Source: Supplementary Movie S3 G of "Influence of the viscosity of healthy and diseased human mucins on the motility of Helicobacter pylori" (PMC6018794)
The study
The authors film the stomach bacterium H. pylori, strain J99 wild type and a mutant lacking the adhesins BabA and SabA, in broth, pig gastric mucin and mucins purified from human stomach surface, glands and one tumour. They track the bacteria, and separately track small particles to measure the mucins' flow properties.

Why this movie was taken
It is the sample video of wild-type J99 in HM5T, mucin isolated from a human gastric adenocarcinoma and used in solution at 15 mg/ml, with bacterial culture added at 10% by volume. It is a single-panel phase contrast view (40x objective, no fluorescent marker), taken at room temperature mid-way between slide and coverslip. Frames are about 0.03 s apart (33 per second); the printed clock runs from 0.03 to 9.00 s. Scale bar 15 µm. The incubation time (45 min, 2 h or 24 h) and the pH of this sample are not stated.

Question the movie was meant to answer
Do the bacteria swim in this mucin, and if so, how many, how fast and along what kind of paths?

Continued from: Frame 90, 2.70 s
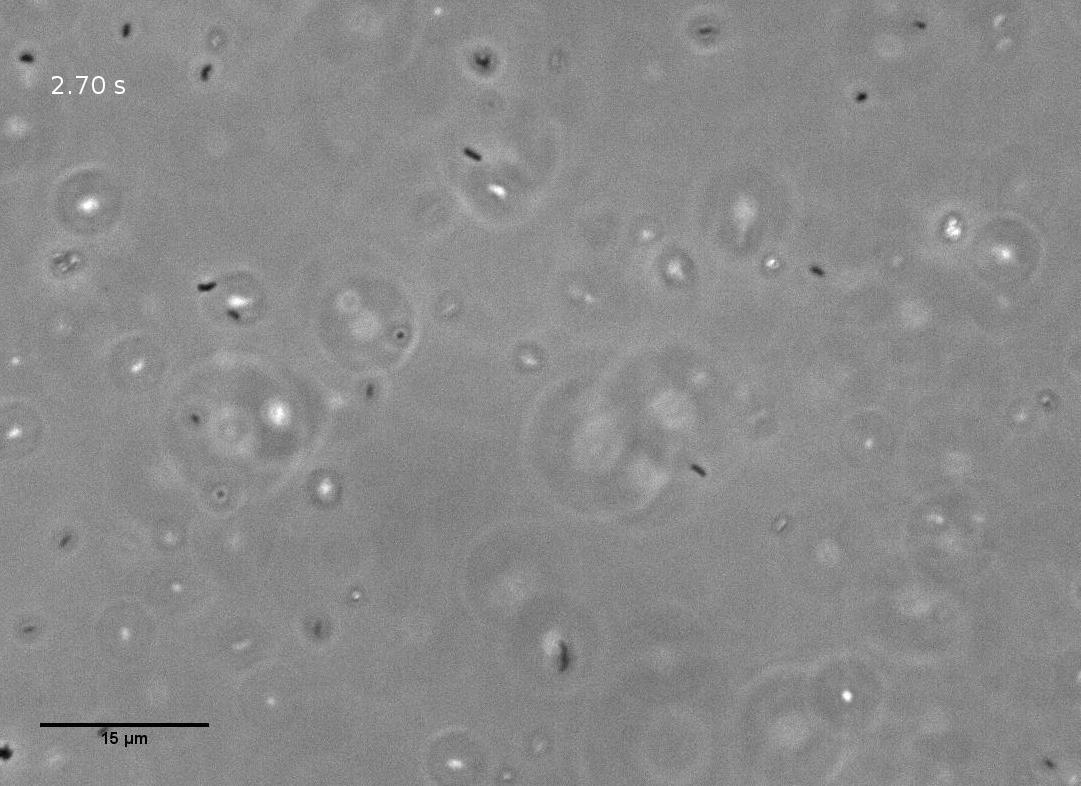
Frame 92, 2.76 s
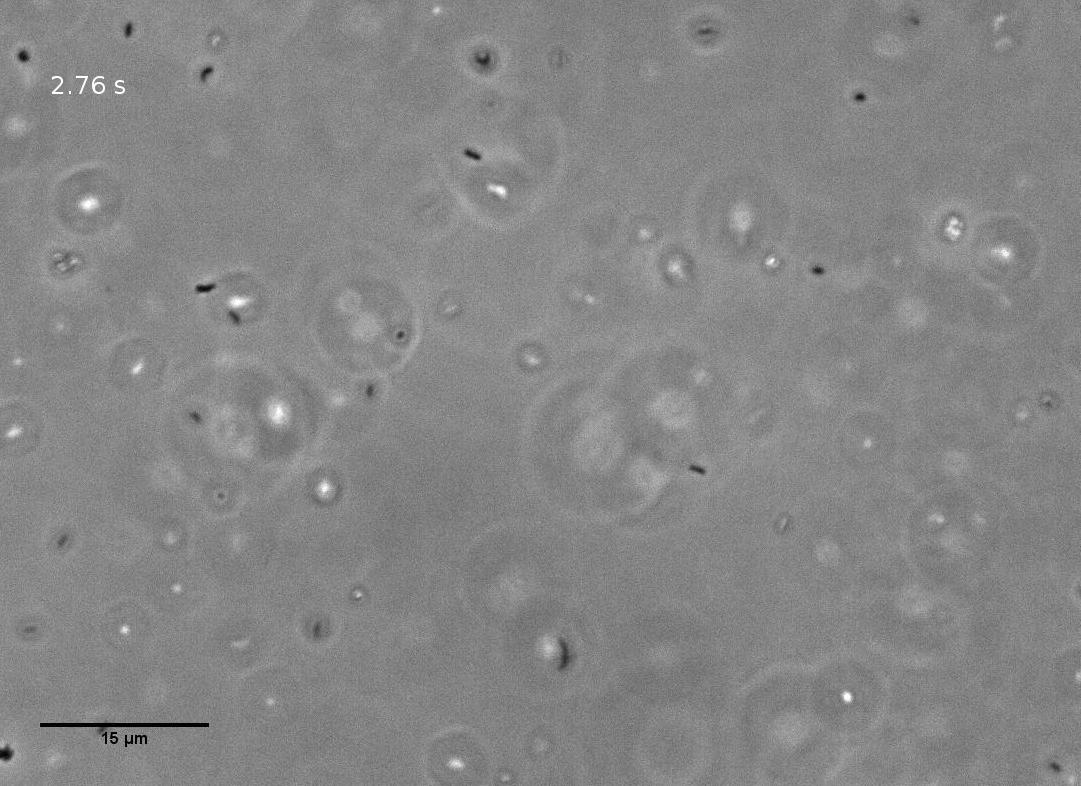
One swimming *H. pylori* cell appears to turn back in these 0.06 s while others maintain thrust. In the upper right, the swimmer that had sharpened into a rod stops advancing and moves about 0.7 µm back toward where it came from, beginning to blur again. That fits a motor reversal that pulls it back away from the focal plane, although two frames are too few to exclude a sharp turn in depth.

The cell whose image overlapped the large curved cell advances about 0.7 µm (roughly 11 µm/s, though so short an interval makes speeds approximate). The curved cell does not shift, which again suggests different depths. The defocused swimmer right of centre also continues, by about 0.6 µm.

Two in-focus non-swimmers, near the centre and right of it, turn by roughly 10 to 20° while their centres barely move. Thermal rotation of a rod this size could do that in a fluid not much thicker than water, whereas a much more viscous one should slow it. This hints at modest local drag, unless weak motor activity helps.

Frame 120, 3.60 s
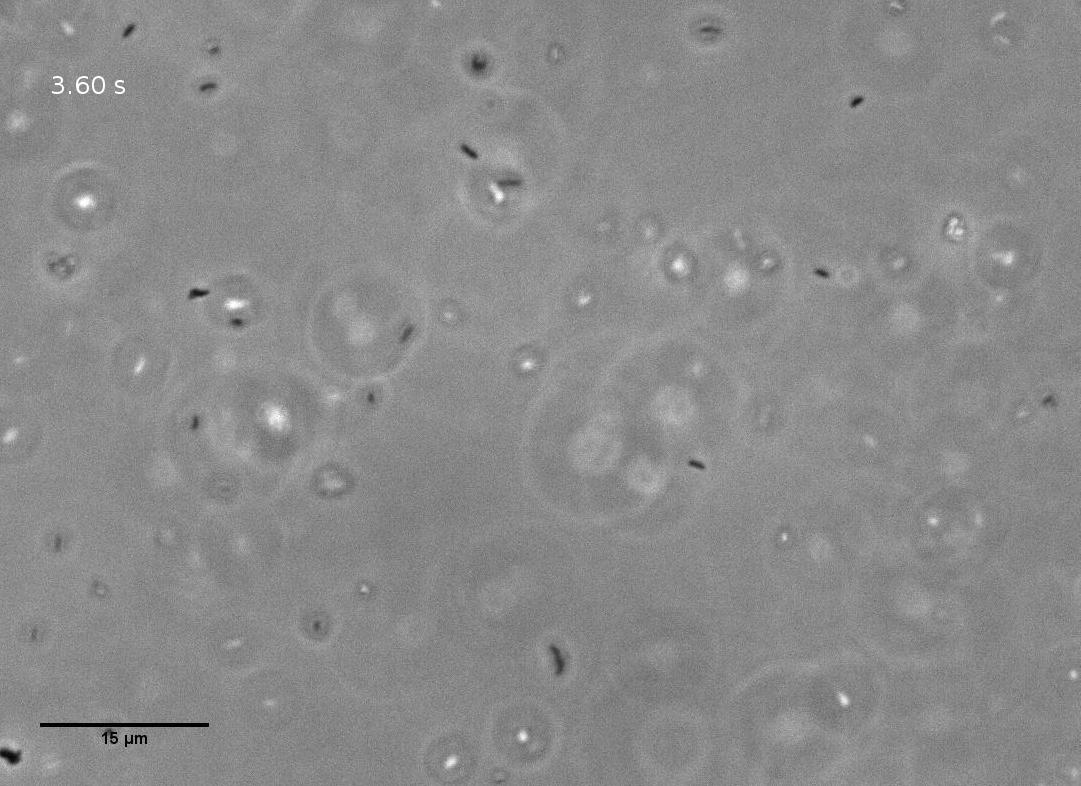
The swimming *H. pylori* cells keep up their thrust, and a paused one starts running again. At lower left, a cell that had come nearly to rest dwells there, its net shift about 1 µm, until about 3.36 s, then leaves at roughly 18 µm/s. Resuming at full speed with no other cell touching it fits its own flagella re-engaging after a pause, though release of a mucin bond could look similar.

The cell that overlapped the large curved one emerges and travels about 8 µm in total (10 µm/s) along a gently bending path, while the curved cell only tilts and shifts about 0.6 µm. This supports the view that they were at different depths.

Above the centre, a faint cell sharpens into a dark rod as it crosses about 7 µm (8 µm/s) to a nearly stationary pair, so it is swimming through depth as well as sideways. The strongly defocused swimmer right of centre slips between two near-stationary neighbours at about 6 µm/s, and a small one beyond it makes about 11 µm/s in a nearly opposite direction. Such opposed motion again excludes flow.

Among non-swimmers, a cell left of centre turns progressively from end-on to side-on with little net travel. The mucin still permits out-of-plane rotation, whether that cell is idle or loosely tethered.

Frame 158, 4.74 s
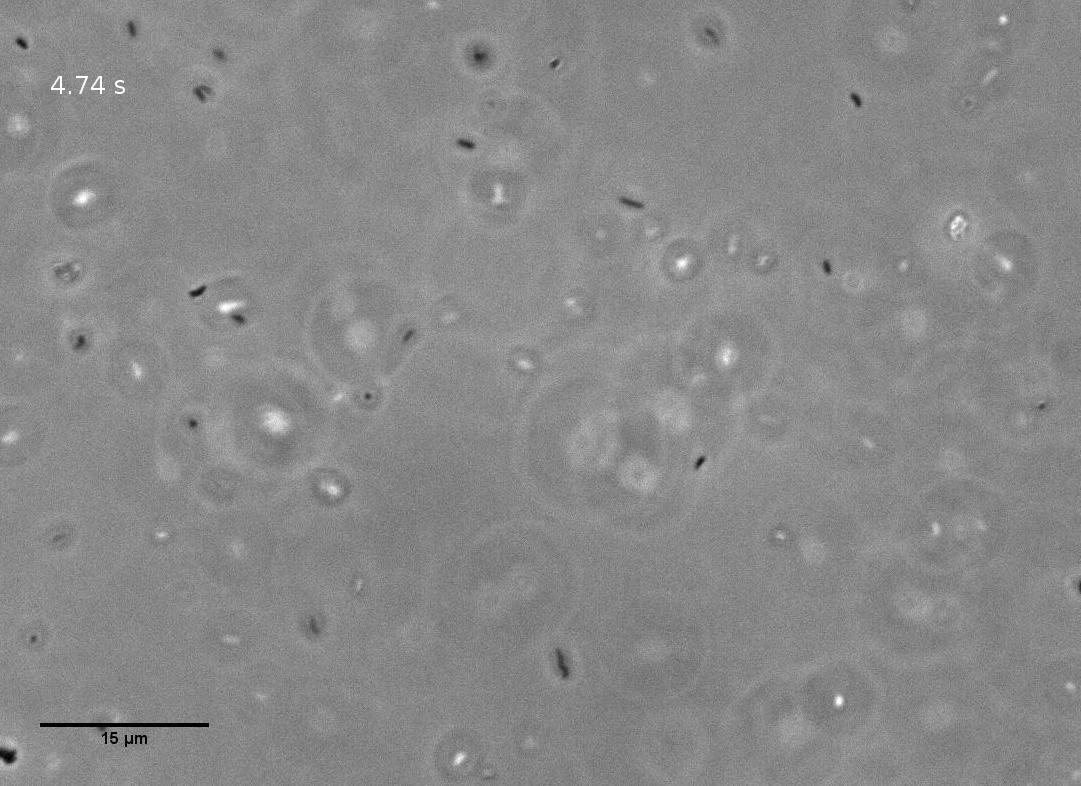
Fast swimming through this tumour mucin is not confined to one exceptional *H. pylori* cell, and a reversal ends one run. At lower left, the cell that had resumed running covers about 11 µm at roughly 18 µm/s until it exits at the field edge, nearly matching the earlier fastest swimmer. It passes straight through the image of a near-stationary cell without slowing, so the two probably lie at different depths.

In the upper right, an out-of-focus swimmer enters and runs at about 14 µm/s until about 4.6 s, then begins backing along the same line at roughly 4 µm/s. Motor reversal is the likely cause; the axis stays close to the path, so the cell has not simply turned round.

Above the centre, the cell that had reached the near-stationary pair clears it without sticking and covers about 11 µm at 9 to 10 µm/s, staying nearly straight and in focus. The strongly defocused swimmer covers about 7 µm (6 µm/s) while its image tightens, so it is probably approaching focus. At upper left, a cell moving at about 10 µm/s ends against a near-stationary one, forming a V; whether it binds, collides or only overlaps in depth is not yet clear.

Two in-focus non-swimmers, near and right of the centre, turn by many tens of degrees with centres shifting under 1 µm, strengthening the case for modest local drag, unless weak motor activity helps turn them.

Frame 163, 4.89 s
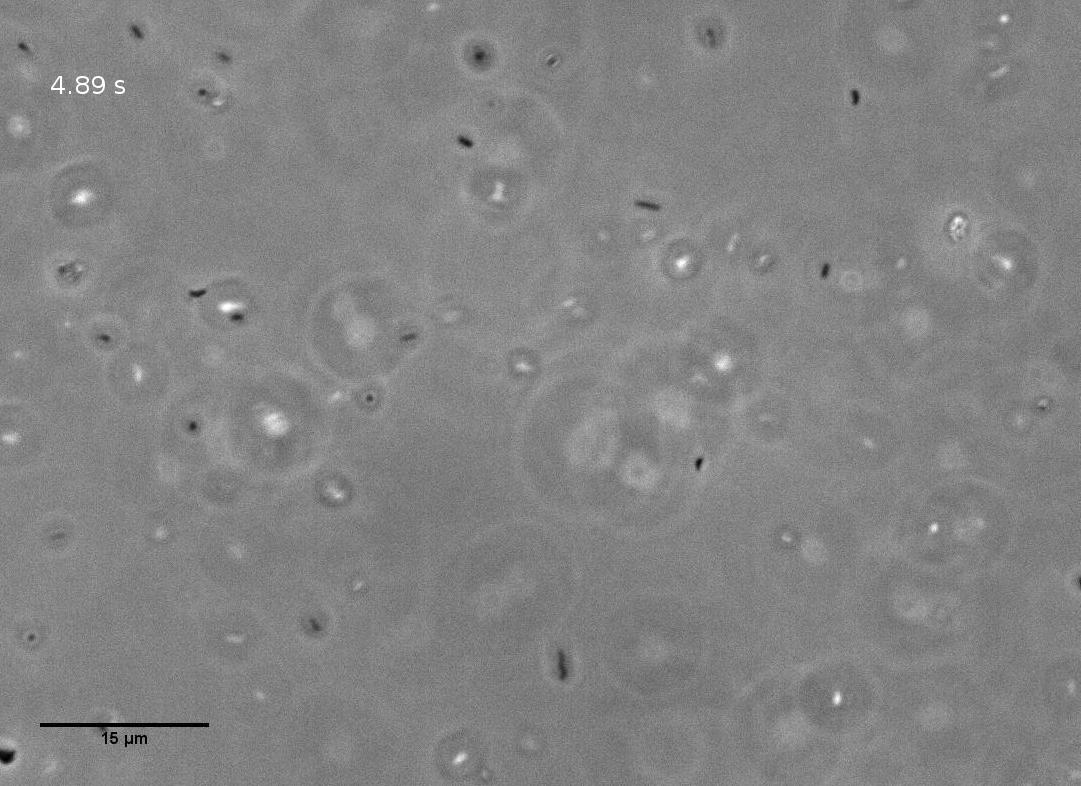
The *H. pylori* cell that ended against a near-stationary neighbour at upper left does not seem to be held there. The V comes apart within 0.15 s: one body stays dark, while the other ends about 1.6 µm away and turns bright as it shifts depth. Their overlap hides which cell left, but they either passed at different depths or touched without lasting adhesion, so earlier doubt about binding now leans against it.

Lower on the left, another cell advances about 2 µm at a steady 13 to 14 µm/s, its body changing tilt and outline on the way, as expected when a curved body counter-rotates against its flagella. The swimmer above the centre holds about 10 µm/s, with its axis close to its path. Neither reverses.

Several non-swimmers turn by tens of degrees with their centres almost fixed, which still fits thermal rotation or a loose tether.

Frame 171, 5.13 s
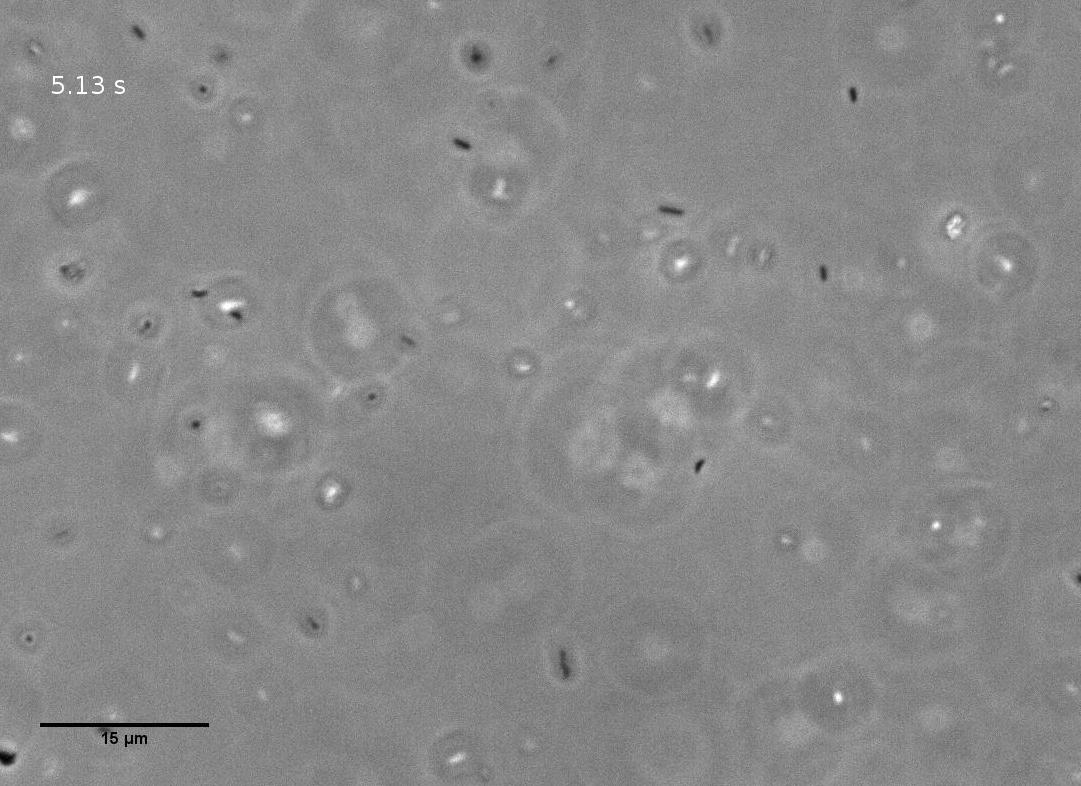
The departing *H. pylori* cell at upper left keeps its flagellar thrust after the close encounter, which settles which body left. The dark cell stays within about 0.5 µm of its position, while the bright one travels another 2.6 µm (about 11 µm/s) and spreads into a ringed image as it moves in depth. Its exit speed is close to the roughly 10 µm/s approach, so it probably passed or brushed its neighbour with no lasting adhesion.

Lower on the left, the tumbling-looking swimmer covers 4 µm at about 16 to 17 µm/s, slightly faster than in the last interval. Its progress is steady even as its outline alternates between spot, bent and elongated, as a rotating curved body would look. The swimmer above the centre holds about 9 µm/s with its axis along its path, and a defocused cell right of centre makes about 7 µm/s on another heading. None reverses.

Most other cells, including the long curved one, still only turn or shift slightly, so idle and loosely tethered cells remain indistinguishable.

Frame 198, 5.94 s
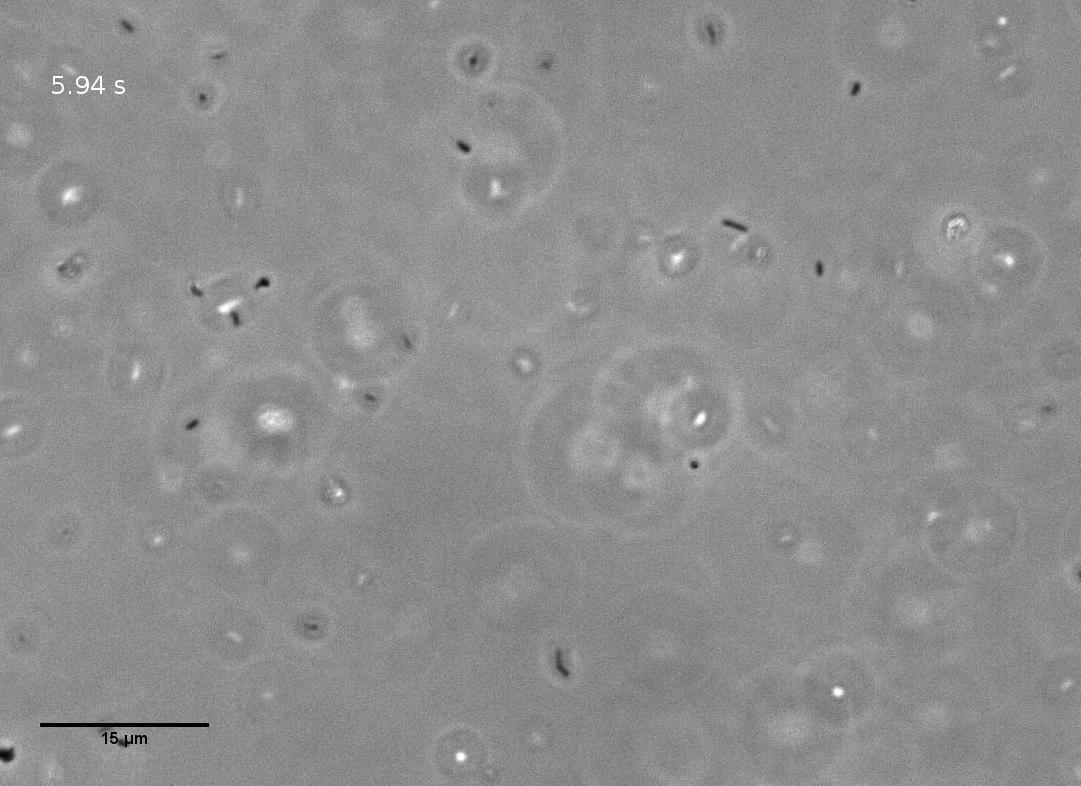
A *H. pylori* cell changes course by more than gentle bending, adding a turn to the run-and-reverse pattern seen in other swimmers. The out-of-focus swimmer that left its upper-left neighbour makes almost no net progress until about 5.40 s, edging forward until about 5.25 s and then back by about 1 µm. It then departs on a heading turned by roughly 60 to 70°, covering about 7 µm at 13 to 14 µm/s. A brief motor reversal probably reoriented it, although a momentary snag or unseen movement in depth could look similar. In other work *H. pylori* swims by running, reversing and reorienting, in broth and in gastric mucin (PMC10058440).

On the left, the swimmer with the changing outline travels about 11 µm at 13 to 15 µm/s, passing through the image of a small group and emerging sharply focused. Its steady speed indicates no capture; the group's cells turn but stay in place, so their depths probably differ. The upper-right cell that backed up stays paused, within about 0.7 µm.

The rod above the centre keeps its axis near its path at about 7 µm/s, somewhat slower than before. Most other cells still only pivot, including a right-of-centre one that turns end-on.

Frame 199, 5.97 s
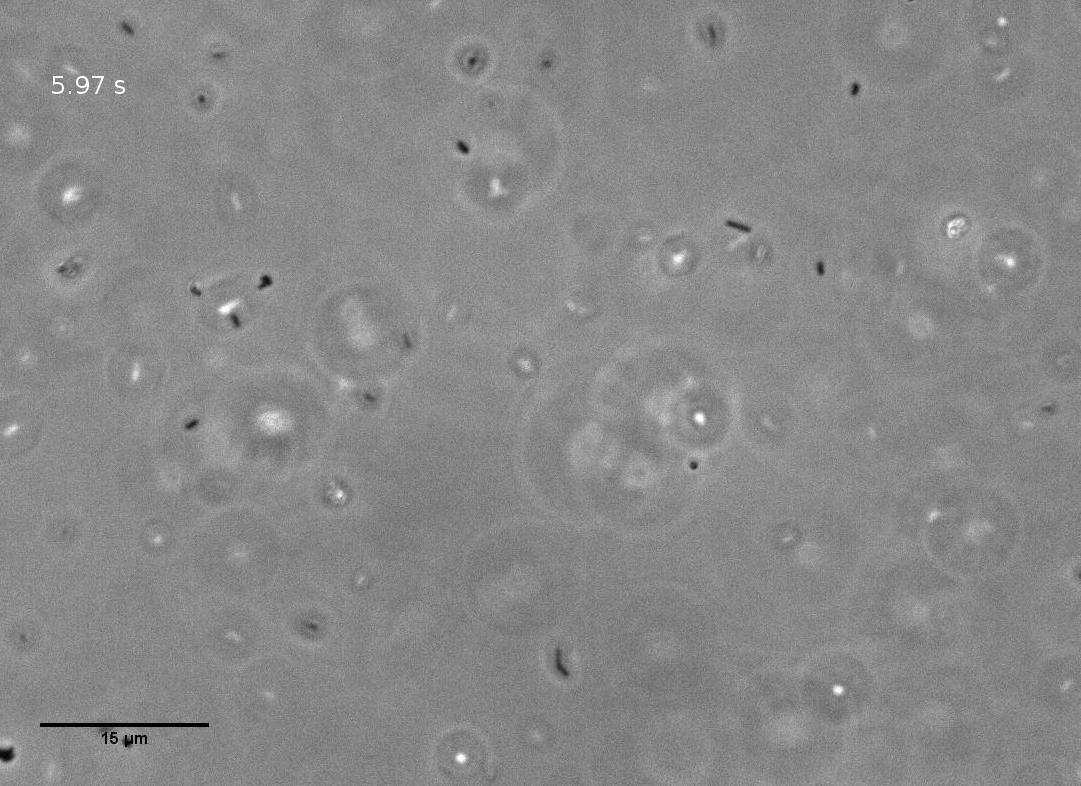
The swimming *H. pylori* cells simply carry on through this single 0.03 s step, with no new turn or stop. The swimmer that emerged from the small group on the left advances about 0.3 to 0.4 µm, and the rod above the centre about 0.3 µm along its own axis. Both fit continued thrust at roughly 10 µm/s, but an error of one pixel would change such speeds by about 3 µm/s, so the rod's earlier slight slowing can be neither confirmed nor dismissed. The left swimmer's outline also shifts between these consecutive frames, as expected if its body is counter-rotating quickly against the flagella.

An out-of-focus cell above that group moves about 0.5 µm, also consistent with swimming. The other cells hardly move. A bright one right of centre looks rounder, perhaps tilting toward end-on, but one step cannot separate thermal rotation from weak motor activity or a loose tether.

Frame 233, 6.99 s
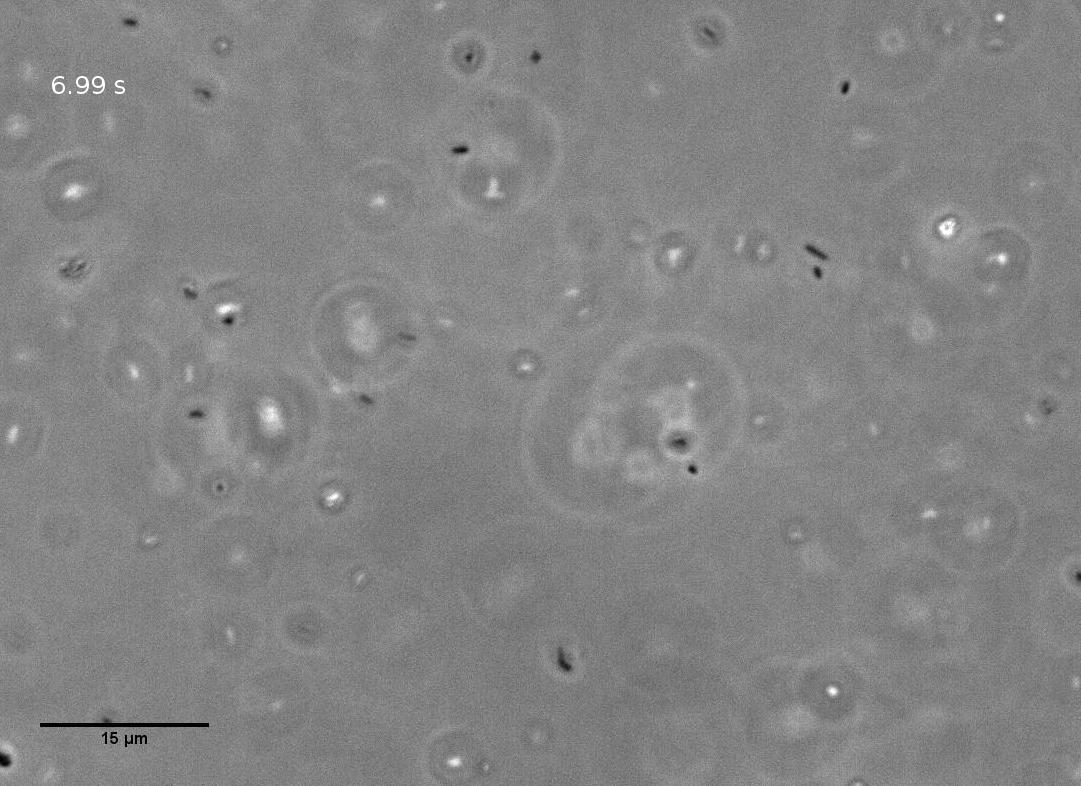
Several *H. pylori* cells continue to swim, and a paused one runs again. In the upper right, the out-of-focus cell that had backed up and then rested for more than a second resumes and covers about 13 µm at roughly 14 µm/s, on a heading within about 20° of its previous run. In the last 0.05 s it stops advancing and starts to move back along its path, probably another reversal. The pause therefore looks like part of its swimming cycle rather than capture.

The swimmer that emerged from the left-hand group moves about 12 µm further (12 µm/s) while its dark body becomes a bright, ringed spot, so it leaves focus without stopping.

The rod above the centre follows a gently bending path, with its axis turning to match, as expected if the flagella push along the body. It averages 7 µm/s, rising from about 6 to 9, and ends near an almost stationary cell without visibly stopping.

Near the centre, a cell turns from bright to dark while moving steadily at only about 3 µm/s. It is probably swimming mainly through depth, since its neighbour barely moves. Most others still only pivot.

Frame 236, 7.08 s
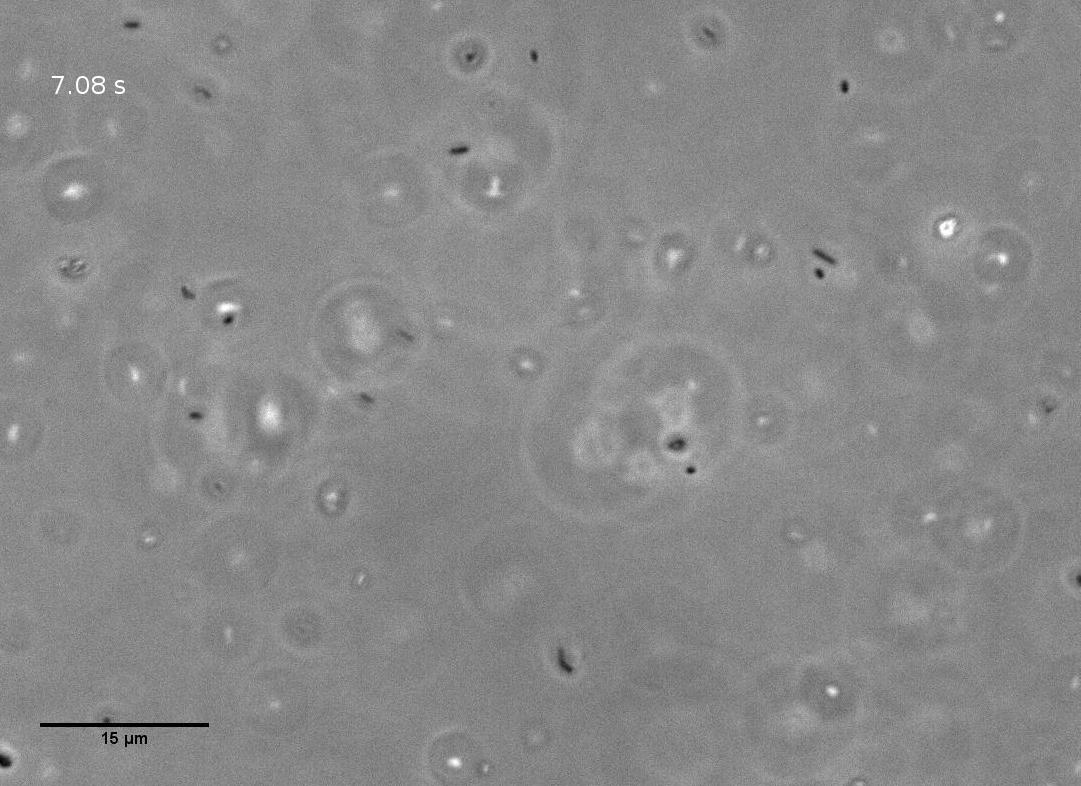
One near-central *H. pylori* cell now shows that its motor is running even though it barely travels. Its centre moves only about 0.3 µm in 0.09 s, yet its dark outline switches between elongated and compact, with its apparent long axis swinging by close to 90° within about 0.03 s. In-focus non-swimmers here typically turn only about 5 to 10° per frame, so the body is probably counter-rotating against active flagella while seen nearly end-on. This strengthens the earlier reading that it swims mainly through depth, although motor-driven spinning on a tether is not excluded.

The upper-right swimmer keeps backing along its incoming path, by about 0.8 µm at roughly 9 µm/s, slower than its run of about 14. This is the run-then-reverse pattern again, with the slower backward leg expected of flagella pulling the body.

The rod above the centre draws past its almost stationary neighbour at 8 to 9 µm/s, its axis along its path, so it is not captured. The defocused swimmer from the left-hand group continues at about 15 µm/s, and a small bright cell on the left moves similarly fast on another heading. Most others only pivot.

